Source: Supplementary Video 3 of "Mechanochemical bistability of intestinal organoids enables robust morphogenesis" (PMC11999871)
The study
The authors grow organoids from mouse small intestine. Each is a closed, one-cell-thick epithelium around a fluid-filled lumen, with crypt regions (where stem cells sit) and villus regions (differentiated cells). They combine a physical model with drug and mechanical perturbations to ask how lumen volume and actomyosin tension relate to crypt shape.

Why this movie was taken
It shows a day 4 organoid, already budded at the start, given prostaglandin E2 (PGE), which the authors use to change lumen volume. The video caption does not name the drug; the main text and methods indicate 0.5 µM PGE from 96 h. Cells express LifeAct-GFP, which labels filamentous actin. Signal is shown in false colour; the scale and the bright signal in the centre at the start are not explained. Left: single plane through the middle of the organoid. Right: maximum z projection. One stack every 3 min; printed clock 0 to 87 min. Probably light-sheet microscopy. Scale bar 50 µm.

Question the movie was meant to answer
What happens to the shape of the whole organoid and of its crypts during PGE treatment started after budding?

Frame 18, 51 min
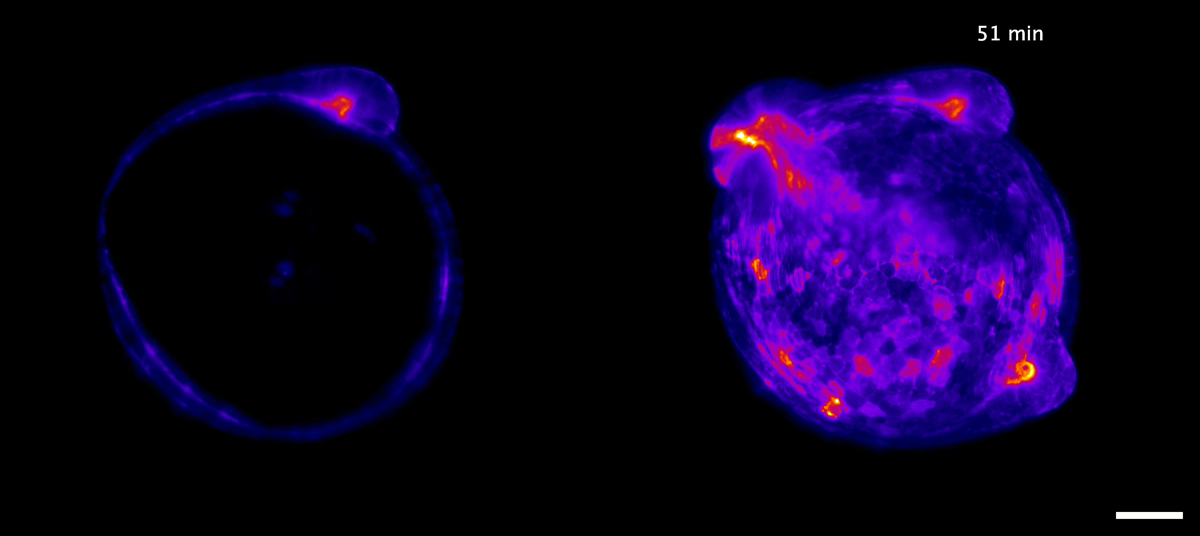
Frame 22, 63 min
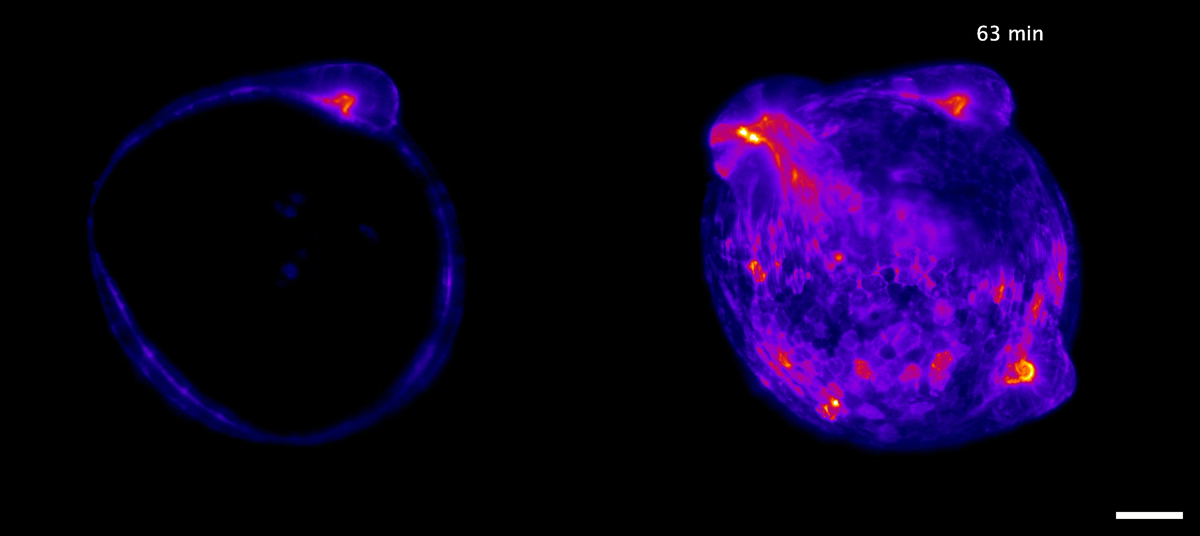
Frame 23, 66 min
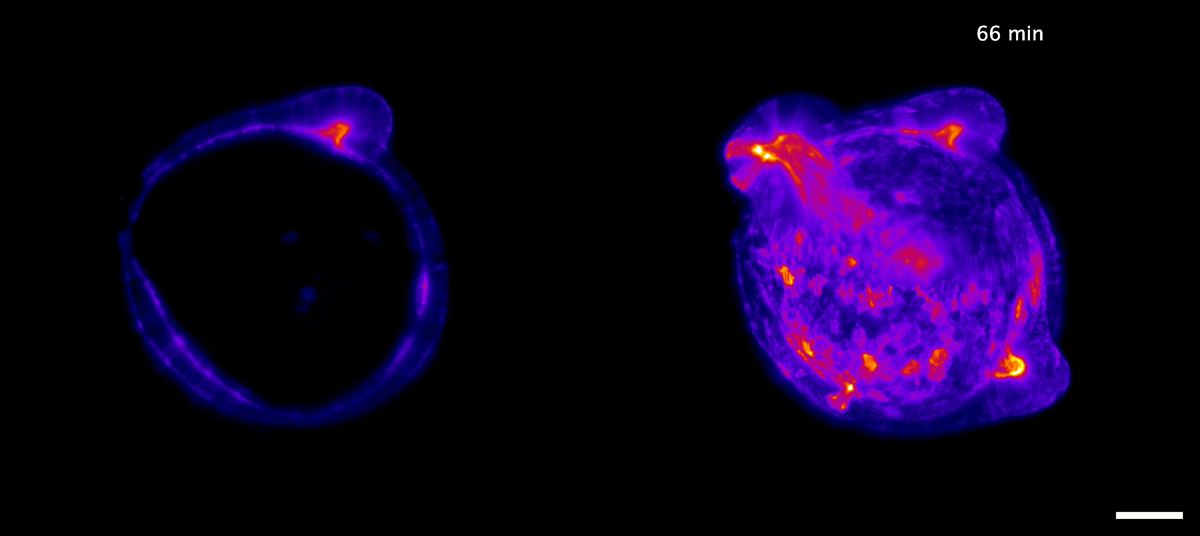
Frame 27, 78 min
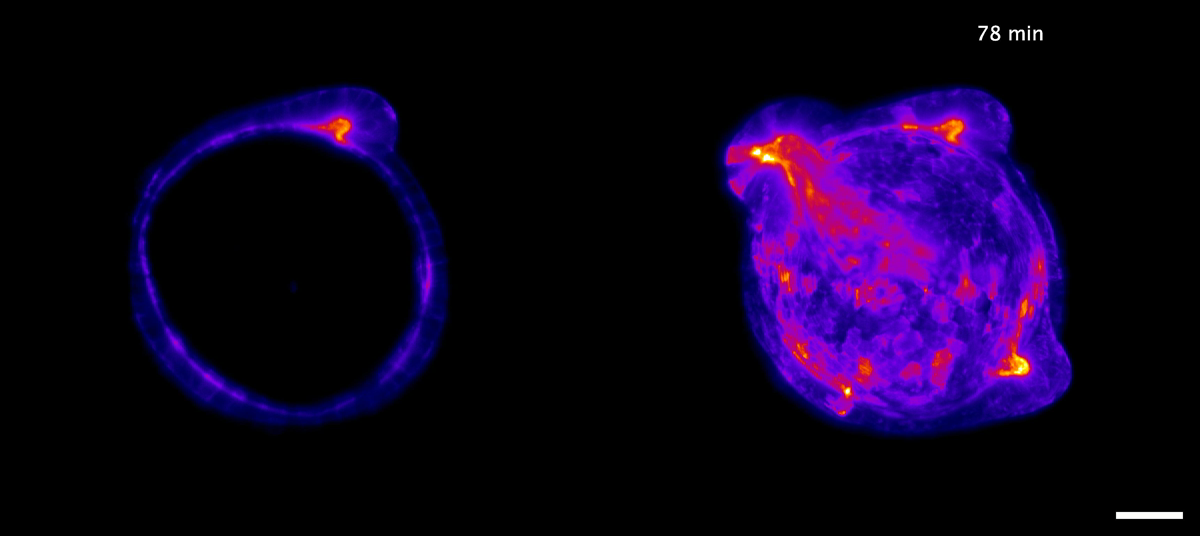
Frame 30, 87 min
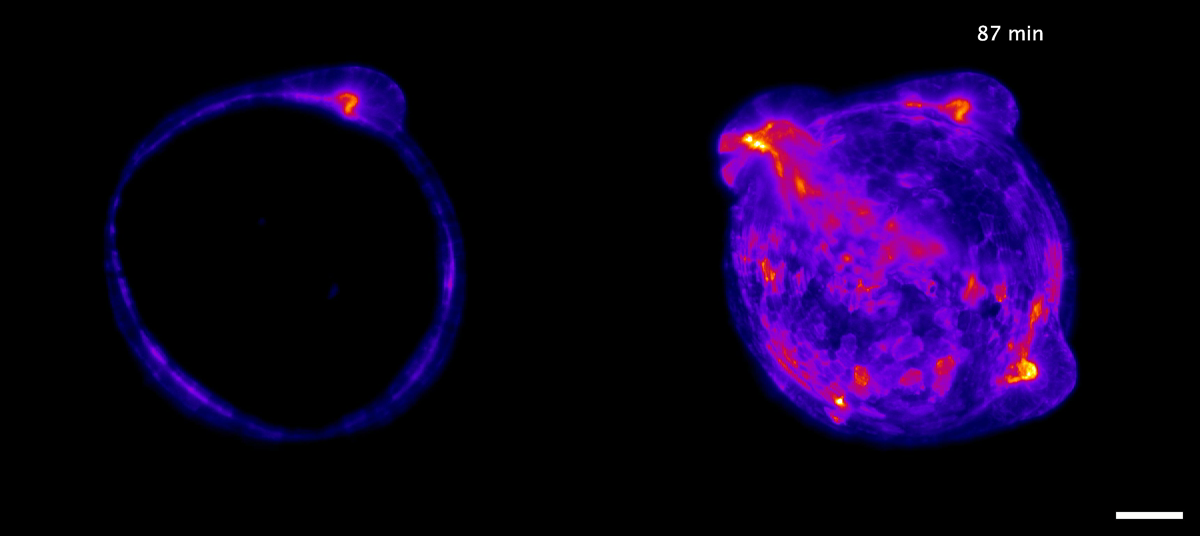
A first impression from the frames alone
Abrupt collapse with a frayed thin flank, then rapid return to filling. Seen: the midplane lumen falls from about 253 to 207 to 180 µm within 6 min, the projected outline shrinks with it, and the thinnest flank becomes stepped and ragged. By 75-78 min a continuous wall spans that flank, and the lumen grows again from about 72 min. Inference: the wall tore or its junctions opened locally, and recoil expelled fluid. The barrier then held again within roughly 3-9 min while secretion continued. That is fast for healing by crawling or proliferation, so recoil bringing the edges together is a plausible first step. No open gap or outflow is visible here.

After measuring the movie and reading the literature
Over-inflated mini-gut probably bursts, then refills
In one movie, a mouse mini-gut swollen by prostaglandin loses about two thirds of its inner fluid in six minutes, probably through a break in its thin wall, and begins to refill within the next three minutes.

What is missing comes first. There is no tracer, junction marker or full z-stack, and no open gap is resolved in this movie. That the wall broke, where, and how it closed are inferences from one large collapse in one organoid.

The organoid is a sealed bag. Prostaglandin makes it secrete, so it swells and its villus wall thins. Between 63 and 69 min the lumen falls from 243 to 166 µm, about two thirds of its volume. The projected outline shrinks too, and wall volume calculated from the midplane stays at 4.2-4.6 million µm3. A focus shift would not do that. Fluid left and the wall thickened.

The left flank is the best candidate outlet. It is the thinnest sector just before the fall; at 66 min it is frayed with a speck outside, and fragments remain on its outer face. Several measurements do not single it out. It was just as dim at 57 min while the organoid was filling, and other sectors were sometimes thinner or dimmer. The top edge moved in 31 µm against 37 at the flank. Luminal debris showed no drift toward it. I put a breach somewhere at 0.85, and at this flank at 0.65.

One of three sister movies shows a hole directly: in Video 4, also prostaglandin-treated, the wall is open at 80 min and the organoid has collapsed by 98 min, with a bright plug. It does not refill by its end. Video 2 has abrupt partial falls but is sampled every 30 min. Untreated Video 1 shrinks gradually in the frames viewed. Rapid refilling is therefore seen in the main movie only.

There, net filling resumes by 72 min, slowly at first, then faster than just before the collapse but slower than the first inflation. The wall holds enough fluid to refill; a residual leak is not excluded. Whether recoil pressed the edges together or junctions were rebuilt is untested.

A smaller loss of 19% occurs at 30-42 min. A faint flank break at 33 min hints at one weak spot failing twice, but the dimming argument is not specific, so I give that 0.2.

The paper averages such dips into Fig. 1d and prints Video 4's broken wall in Extended Data Fig. 1f while discussing myosin; I found no mention of spontaneous rupture. Sudden collapse and re-expansion by rupture is published for pancreatic organoids, and I recall an unverified 2021 report in intestinal organoids. This is a well-sampled new case of a known behaviour.

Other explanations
1. Plane shift or drift: excluded as the main cause (projection and wall volume). <0.02.
2. Diffuse junction opening without a local tear: fits the spread-out retraction (left and top) and the lack of a resolved gap; does not explain local fraying and specks. About 0.09. Needs a tracer; untested.
3. Breach out of plane, flank fraying being crumpling of very thin cells during recoil: about 0.2, counted inside the 0.85. Needs the z-stack; untested.
4. Contraction or rapid absorption: absorbing about 5 million µm3 in 6 min and then secreting again by 72 min is unlikely; contraction needs an outlet. <0.04.
5. Phototoxic weakening from imaging every 3 min could contribute to a breach; not testable. Laser cutting in the paper was done on a separate confocal set-up.

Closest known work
Nearest opened: PMC7903752. Pancreas-derived organoids inflate, 'suddenly' collapse to about initial size, then expand again; modelled as shell rupture with outflow, following Ruiz-Herrero et al. Same: inflation, abrupt collapse, refill, rupture idea. Left as new here: mouse intestine under PGE, 3 min sampling, fraying of the thinnest sector at the moment of loss, net refill by the next 3 min step, in one organoid. 
PMC11999871 (source, opened): laser-broken swollen bulged organoids lose volume and thicken; induced rather than spontaneous. 
PMC12807866 (abstract only): permeability lowers lumen pressure in pancreatic organoids. 
PMC9388485 (word search): no match. 
Memory only, not returned by searches: Tallapragada et al. 2021, Cell Stem Cell, inflation-collapse dynamics in intestinal organoids. If as recalled, it covers the same class of event in the same tissue and would remove most of the novelty.

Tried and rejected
Plane shift. Repeated or spliced frames: none indicated by frame differences. Script import failure. Flank dimming as a leak marker: rejected, since it is equally low at 57 min while filling. Asymmetric retraction as proof of the outlet: weakened, since the top edge moved 31 µm against 37 at the flank. Debris drift: no direction. Automatic lumen segmentation failed in Video 4 frames 4-5 and at several Video 2 times (zeros at 1-1.5 h and 16.5 h); Video 2 late falls were checked by eye.

